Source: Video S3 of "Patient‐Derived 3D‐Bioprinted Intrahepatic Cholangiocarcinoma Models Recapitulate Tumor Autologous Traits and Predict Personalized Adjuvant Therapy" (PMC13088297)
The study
The authors isolate primary cells from surgically removed human ICC (a bile duct cancer within the liver), mix them into a GelMA/HAMA hydrogel (6.5%/0.5%), print small grids (5 x 5 x 0.8 mm), harden them with 405 nm light and culture them for use in drug testing.

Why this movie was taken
It is part of the basic bright-field description of the printed constructs in culture. There is no fluorescent marker; grey levels are transmitted light only. No drug treatment is mentioned for it. The text cites Videos S2-S8 together for constructs from several patients and S4-S8 for patient ICC29; which patient S3 shows is not stated. The first and last frames differ greatly in magnification, so this may be a live microscope recording with changes of objective, field or focus rather than a time-lapse; this is unsure. Culture day, frame interval and scale are not given; no clock or scale bar is visible in these two frames.

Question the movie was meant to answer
What do the cells and the printed gel look like in culture, and how are the cells arranged within it at different magnifications?

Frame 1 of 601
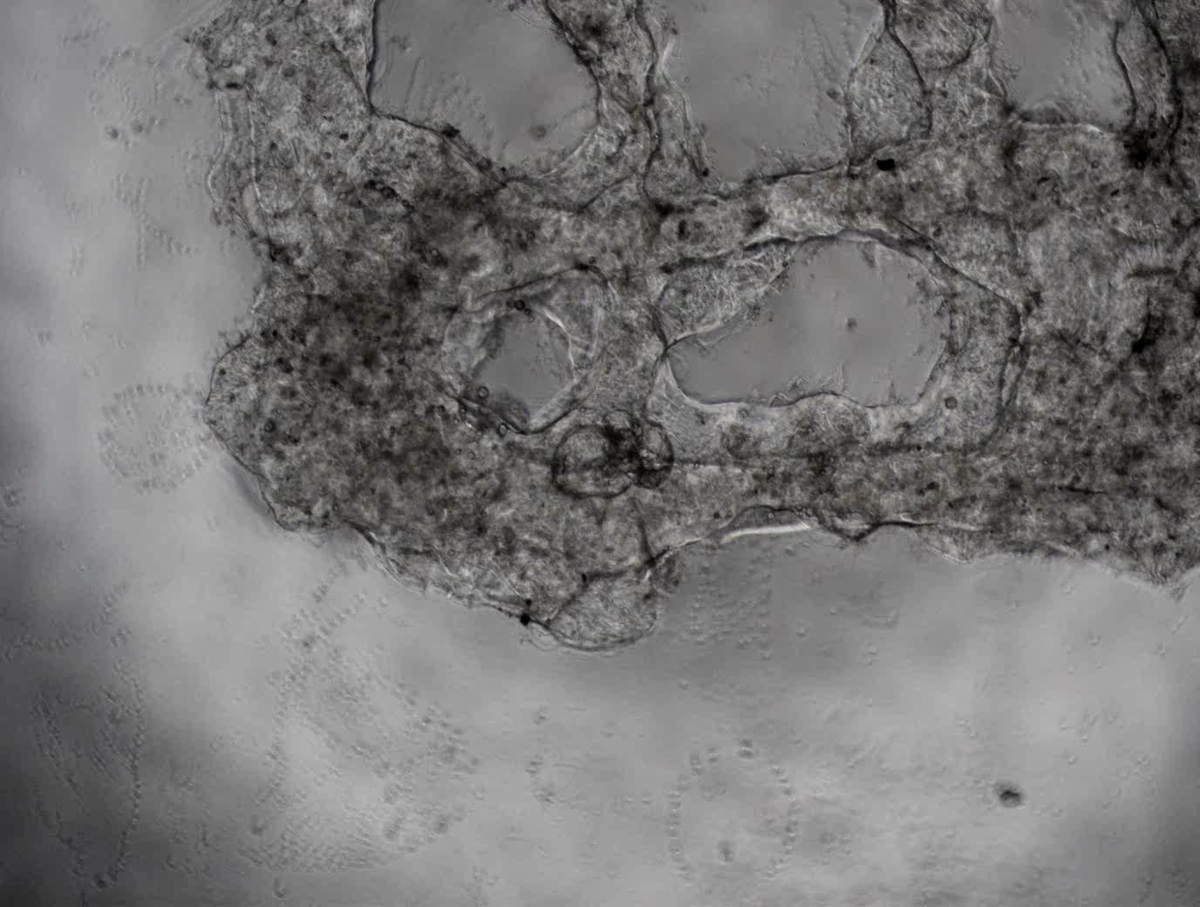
The system is a printed piece of bile duct tumour: primary cells from a patient's intrahepatic cholangiocarcinoma, held in a light-crosslinked GelMA/HAMA gel. The gelatin component offers integrin-binding and protease-cleavable sites and the hyaluronic acid component a ligand for CD44, so in gels of this kind carcinoma cells can attach, divide into clusters and remodel their surroundings. The lattice's open pores let medium reach more of the gel surface, shortening the path for oxygen and nutrients into the strands. No drug is mentioned here; the recording asks how the cells occupy the gel.

At this low magnification the construct is intact as a network, its strands fused at the junctions around medium-filled pores, though the uneven pores and lobed margin suggest soft gel that spread or swelled after printing. The most distinct object in the gel is a sharply outlined body of several lobes with a dark core, lying in the junction between the small and the large pore; it could be a large tumour-cell cluster, although a fold, cavity or bubble in the gel could also look like this. Elsewhere the strands are densely granular, darkest in the broad corner, where cells are probably crowded; greater gel thickness would also block light. Fine bristles along some edges could be cells reaching outward or frayed gel. Single cells cannot be identified reliably, and transmitted light cannot separate living cells from debris, so viability and growth remain open.

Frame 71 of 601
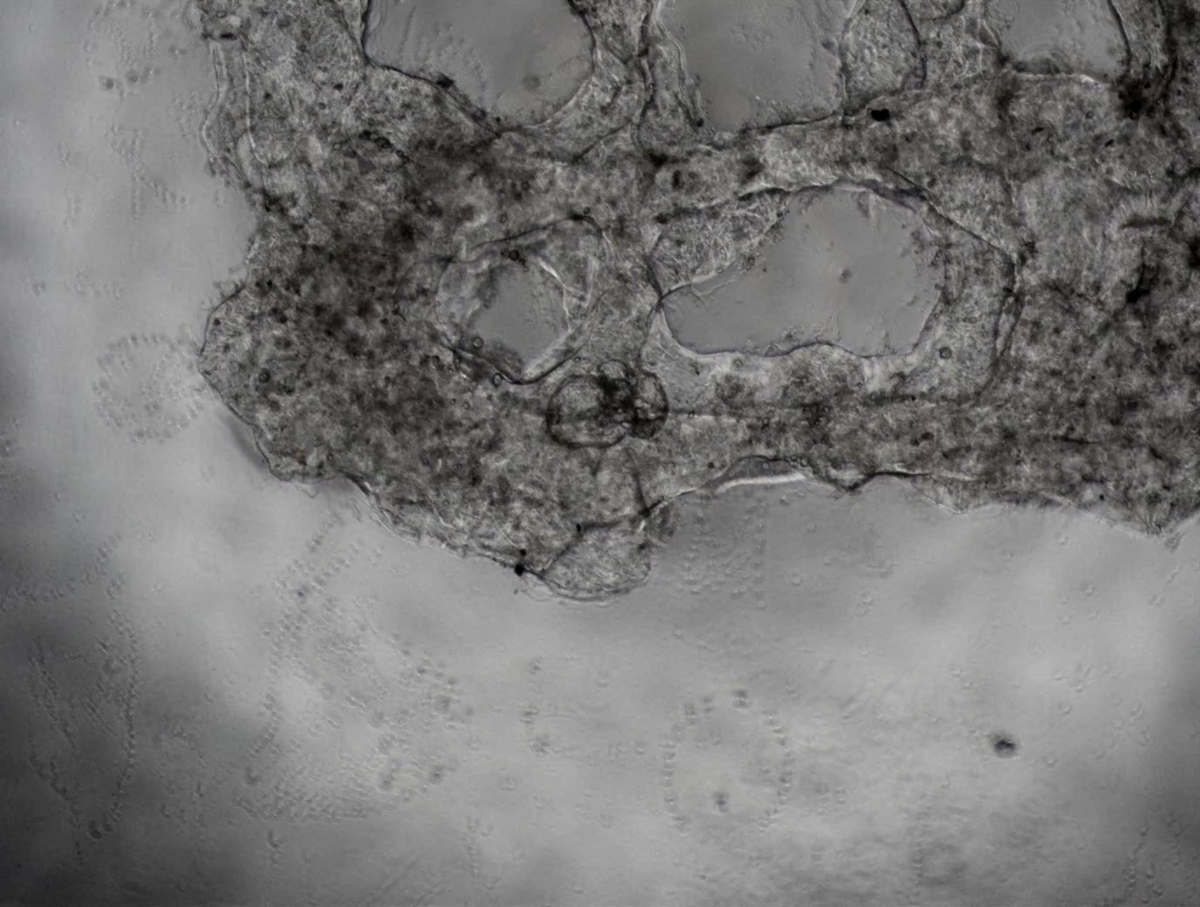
The printed tumour tissue does not visibly change over this interval. Strands, pores and the dense corner keep their shapes and spacing, and the late displacement carries the construct together with the particles on the dish around it, so the stage probably moved; the gel did not contract and the cells did not migrate.

This steadiness fits a covalently crosslinked network that bears its own weight, with cells or aggregates held in place by the surrounding mesh. The bristles along the pore edges also stay fixed, with no waving or extension, but that does not settle whether they are cell protrusions or frayed gel. In other 3D cultures, carcinoma cells typically spread, invade and divide over hours to days. If this is a live recording lasting seconds, as the sudden shift suggests, cells could be active without any visible sign, so the stillness says nothing about their viability.

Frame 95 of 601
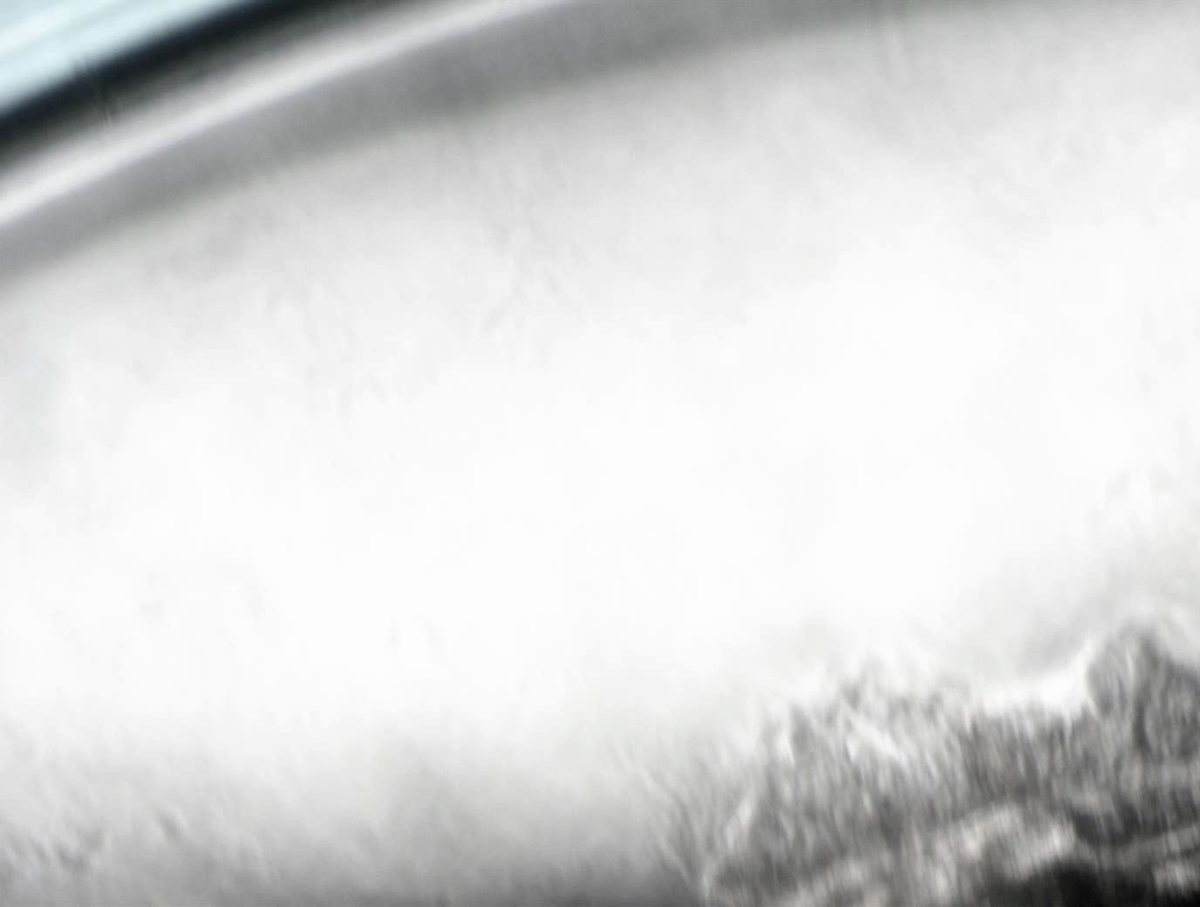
No biological change can be read from this interval, because the printed tumour tissue leaves view, the field goes completely black for several frames, and gel returns only as a ragged, smeared margin. Abrupt loss of all light followed by a curved edge sweeping off the field fits a change of objective on a live microscope, which supports the earlier suggestion that this is not a time-lapse; a curved well wall seen while the dish was moved could look similar, but another well is not needed to explain it.

The gel now in view is therefore most likely the same construct. Its rougher outline should not be read as invasion, swelling or breakdown of the earlier margin, since cells remodel a crosslinked matrix over hours to days and motion blur hides the true edge. Its dark interior again suggests dense material, cells or thick gel, but no cell can be made out.

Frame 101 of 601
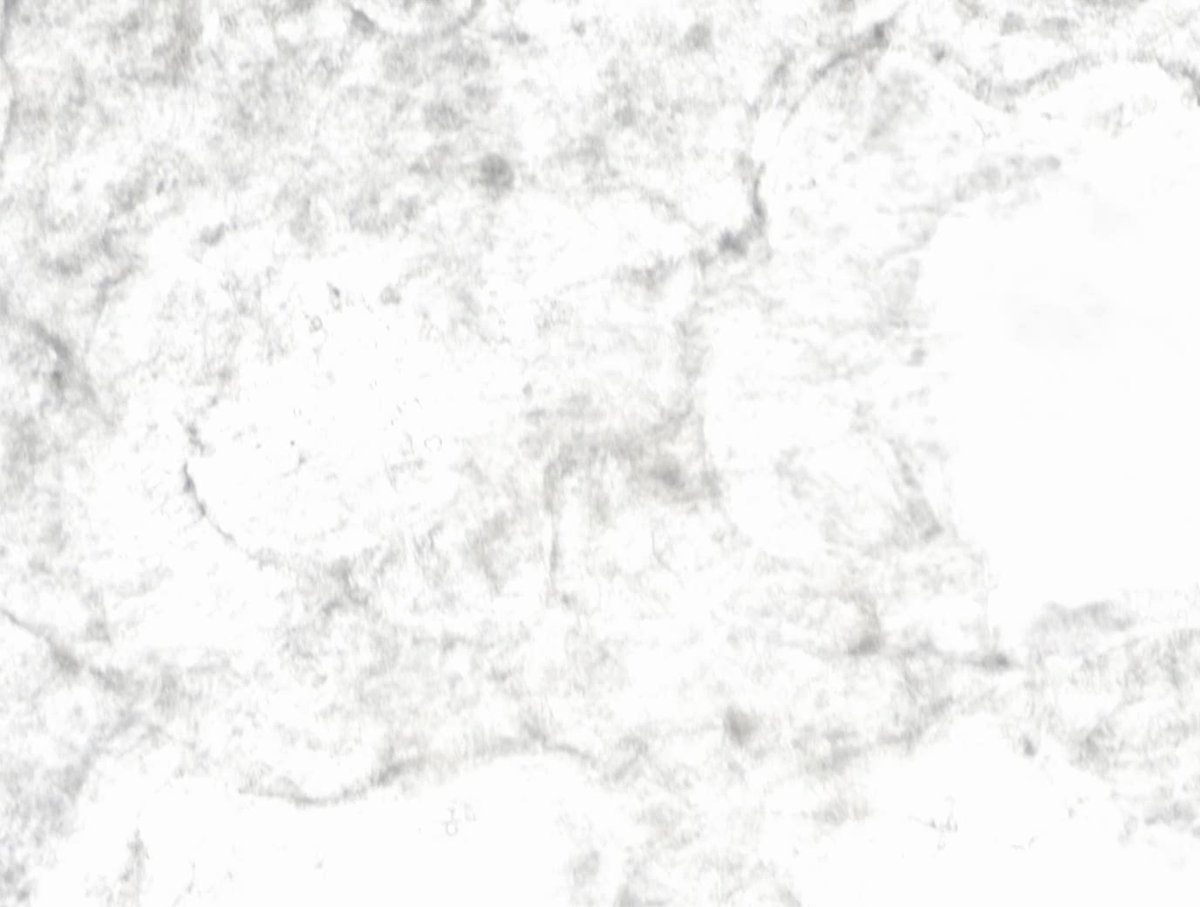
The printed tumour tissue is again a continuous strand network, now seen about 2.5 times larger than at the start, so uneven filling of its strands becomes visible. Clear, medium-filled pores sit beside rounded pale areas crossed by faint texture, probably pores partly closed by gel that spread or swelled before or after crosslinking. Such thin films would still let oxygen and small molecules through, whereas cells deep in the thick, fused regions would have a longer diffusion path.

Compact dark spots within the strands could be small tumour-cell aggregates, and the thin wavy lines are more likely strand borders or gel folds than elongated cells. Tiny ring-like bodies in the clear areas could be loose cells, bubbles or debris.

The strands and spots shift together between frames, so the stage moved, not the cells. The tissue's paleness probably reflects brighter exposure, not cell loss; this also weakens my earlier use of darkness as a sign of crowding.

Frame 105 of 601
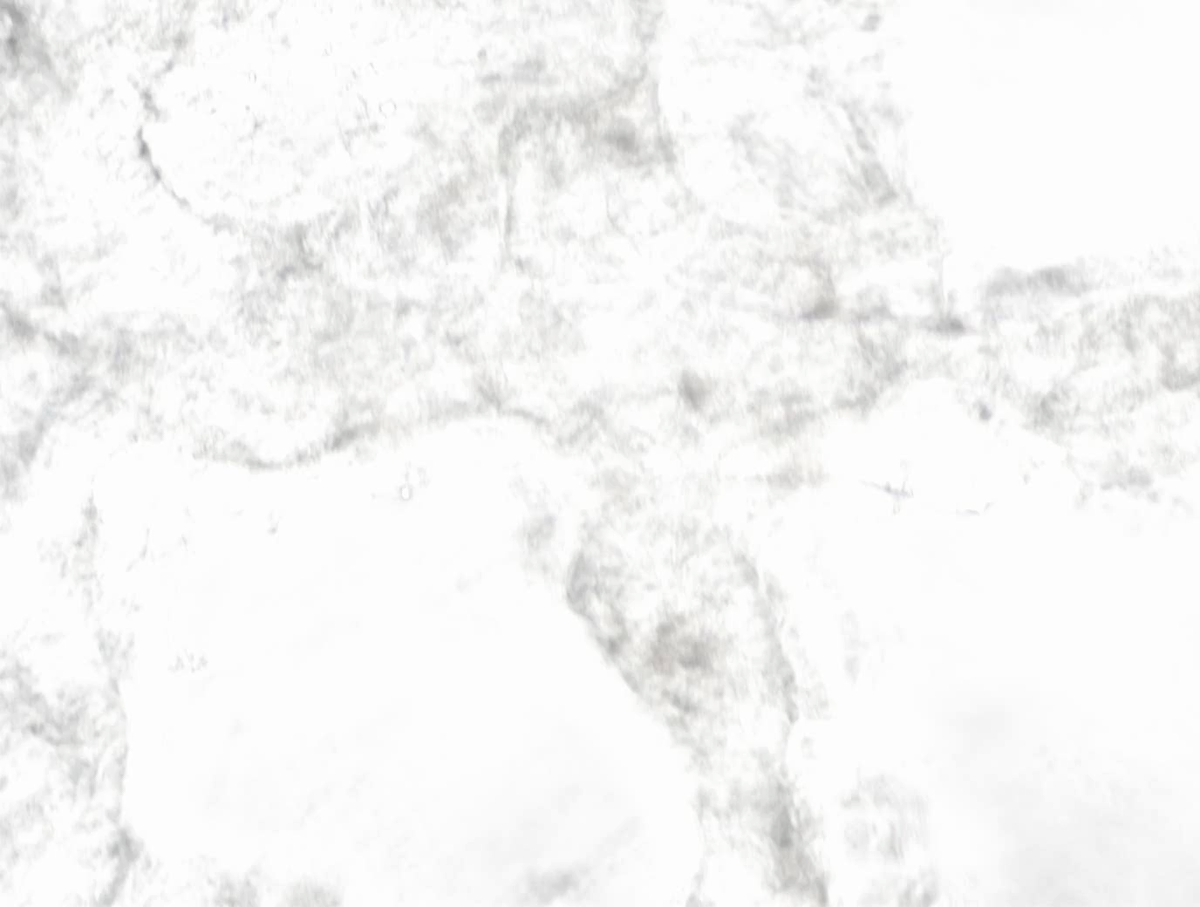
The printed tumour tissue itself does not change. The hooked fold, the compact dark spots and the strand borders keep their spacing as they shift together, so the stage moved again and brought a neighbouring part of the lattice into view. The small ring-like bodies in the pore shift by about the same amount, which suggests they are resting on or stuck to a surface, though that does not tell cells from debris.

The newly shown strand narrows as it leaves the fused junction and separates two clear, medium-filled pores. Cells in such a strand would be supplied from both sides, unlike those deep in the junction. Its patchy texture and diffuse dark core could be a tumour-cell aggregate out of focus, or simply thicker gel. The darker borders might mark cells gathered near the medium, where oxygen is usually highest in 3D gels, but a gel edge also bends light and would look similar. No individual cell is resolved.

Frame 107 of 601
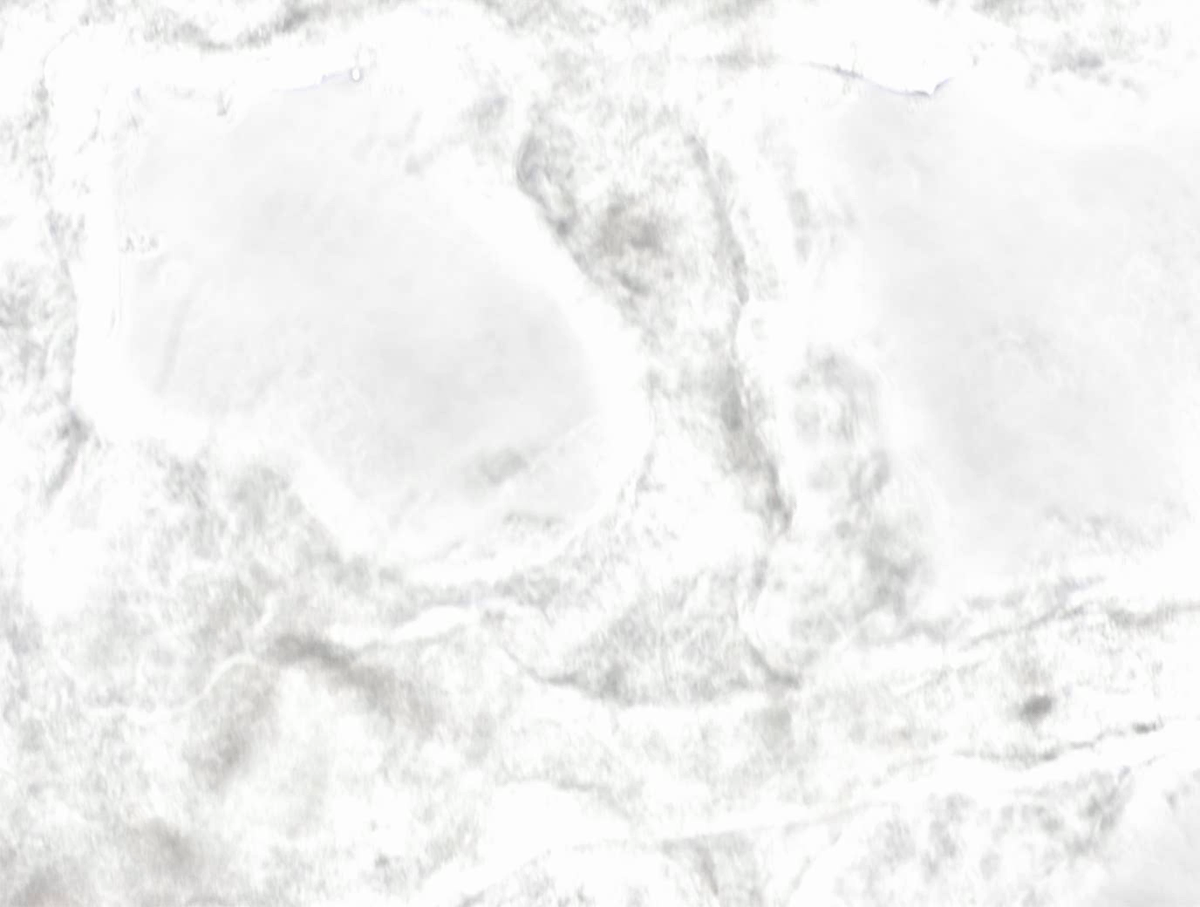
The printed tumour tissue does not change; the stage has carried the view along the narrowing strand to the next crossing of the lattice. The strand's dark core, its dark borders and the small ring-like bodies in the pore all shift together and keep their spacing, so nothing migrated or contracted.

The strand now appears as a bridge between two broad fused regions, with one pore enclosed almost all the way round by gel. Texture runs through the strand into the lower crossing, so cell-laden gel probably merged there before crosslinking; the long lines across it look like strand borders or folds rather than elongated cells. A compact dark spot there, and a mottled, lumpy patch beside the strand, could be tumour-cell aggregates or uneven gel.

The pore interiors look greyer inside a bright rim, probably from exposure or edge optics rather than new material. That rim makes me more cautious about reading dark borders as cells gathered near medium.

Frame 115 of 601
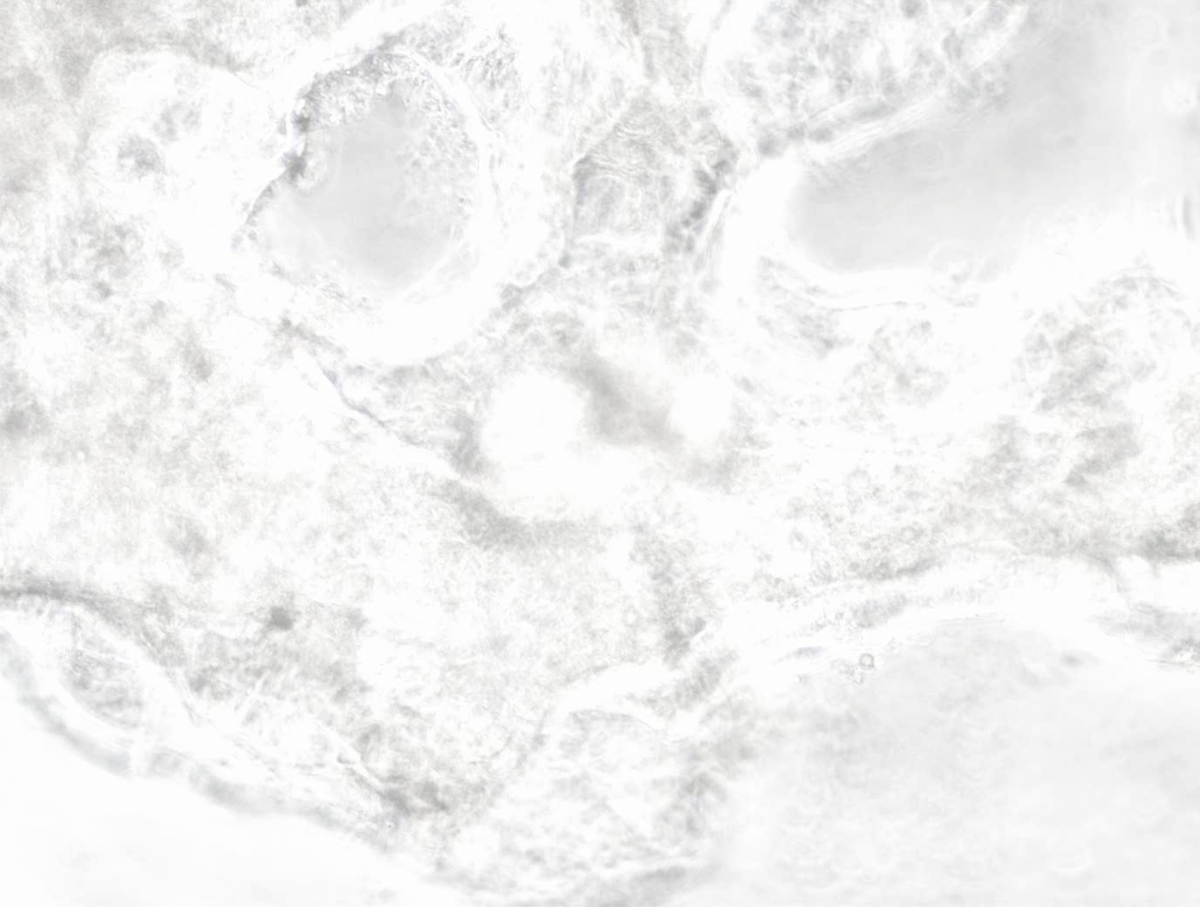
The printed tumour tissue again shows no change of its own: the stage has carried the view past the crossing, back to the broad fused region shown at the start, now enlarged. The small round pore, the tip of the elongated pore and the fused gel between them keep their spacing as they shift. The brief darkening of the elongated pore reverses, so it reflects exposure, not something released into the medium.

The gel here surrounds a much smaller pore than those just passed, probably narrowed by gel spreading before crosslinking; less medium would then reach cells around it. Its wall carries a knobbly, granular lining along part of the margin. An optical rim alone would look smoother, so this lining is a better candidate for tumour cells or small clusters at the gel surface than the dark borders noted earlier. Cells may survive or divide better there, or may simply have settled; roughened gel or debris remains possible, and no growth is seen. The pale patches in the junction lie between the two pores, where the lobed body was seen at low magnification.

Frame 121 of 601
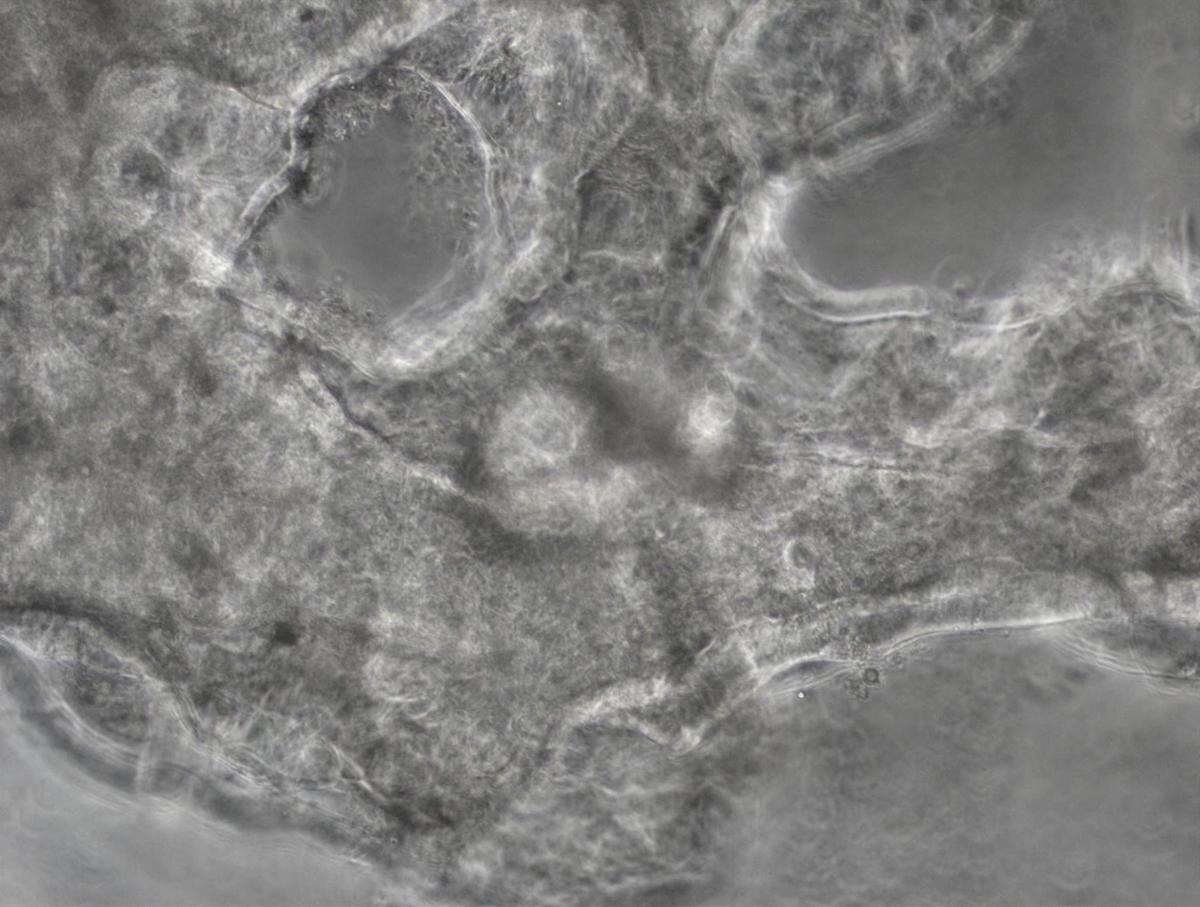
The printed tumour tissue does not change over this interval. Exposure falls and the same pores, folds and dark spots come back in place, confirming that the earlier paleness was overexposure and not loss of cells or gel.

With contrast restored, the broad fused region shows dense, fine granular and fibrous-looking texture right up to the pores. Tumour cells are probably embedded through the gel depth and superimposed in projection, but gel microstructure could contribute, and no cell outline or duct-like lumen can be made out. The best cell candidates are the discrete granules lining the small round pore and a few rounded bodies at the construct's outer edge. They could be cells that reached, or were deposited on, the gel surface, where medium is closest; debris is also possible.

The tip of the elongated pore shows a smooth, layered gel edge, with no cells resolved there at this depth. The two pale, rounded patches in the junction are most likely the lobed body of the first view, now out of focus, so they should not be read as thinner gel or as separate hollows.

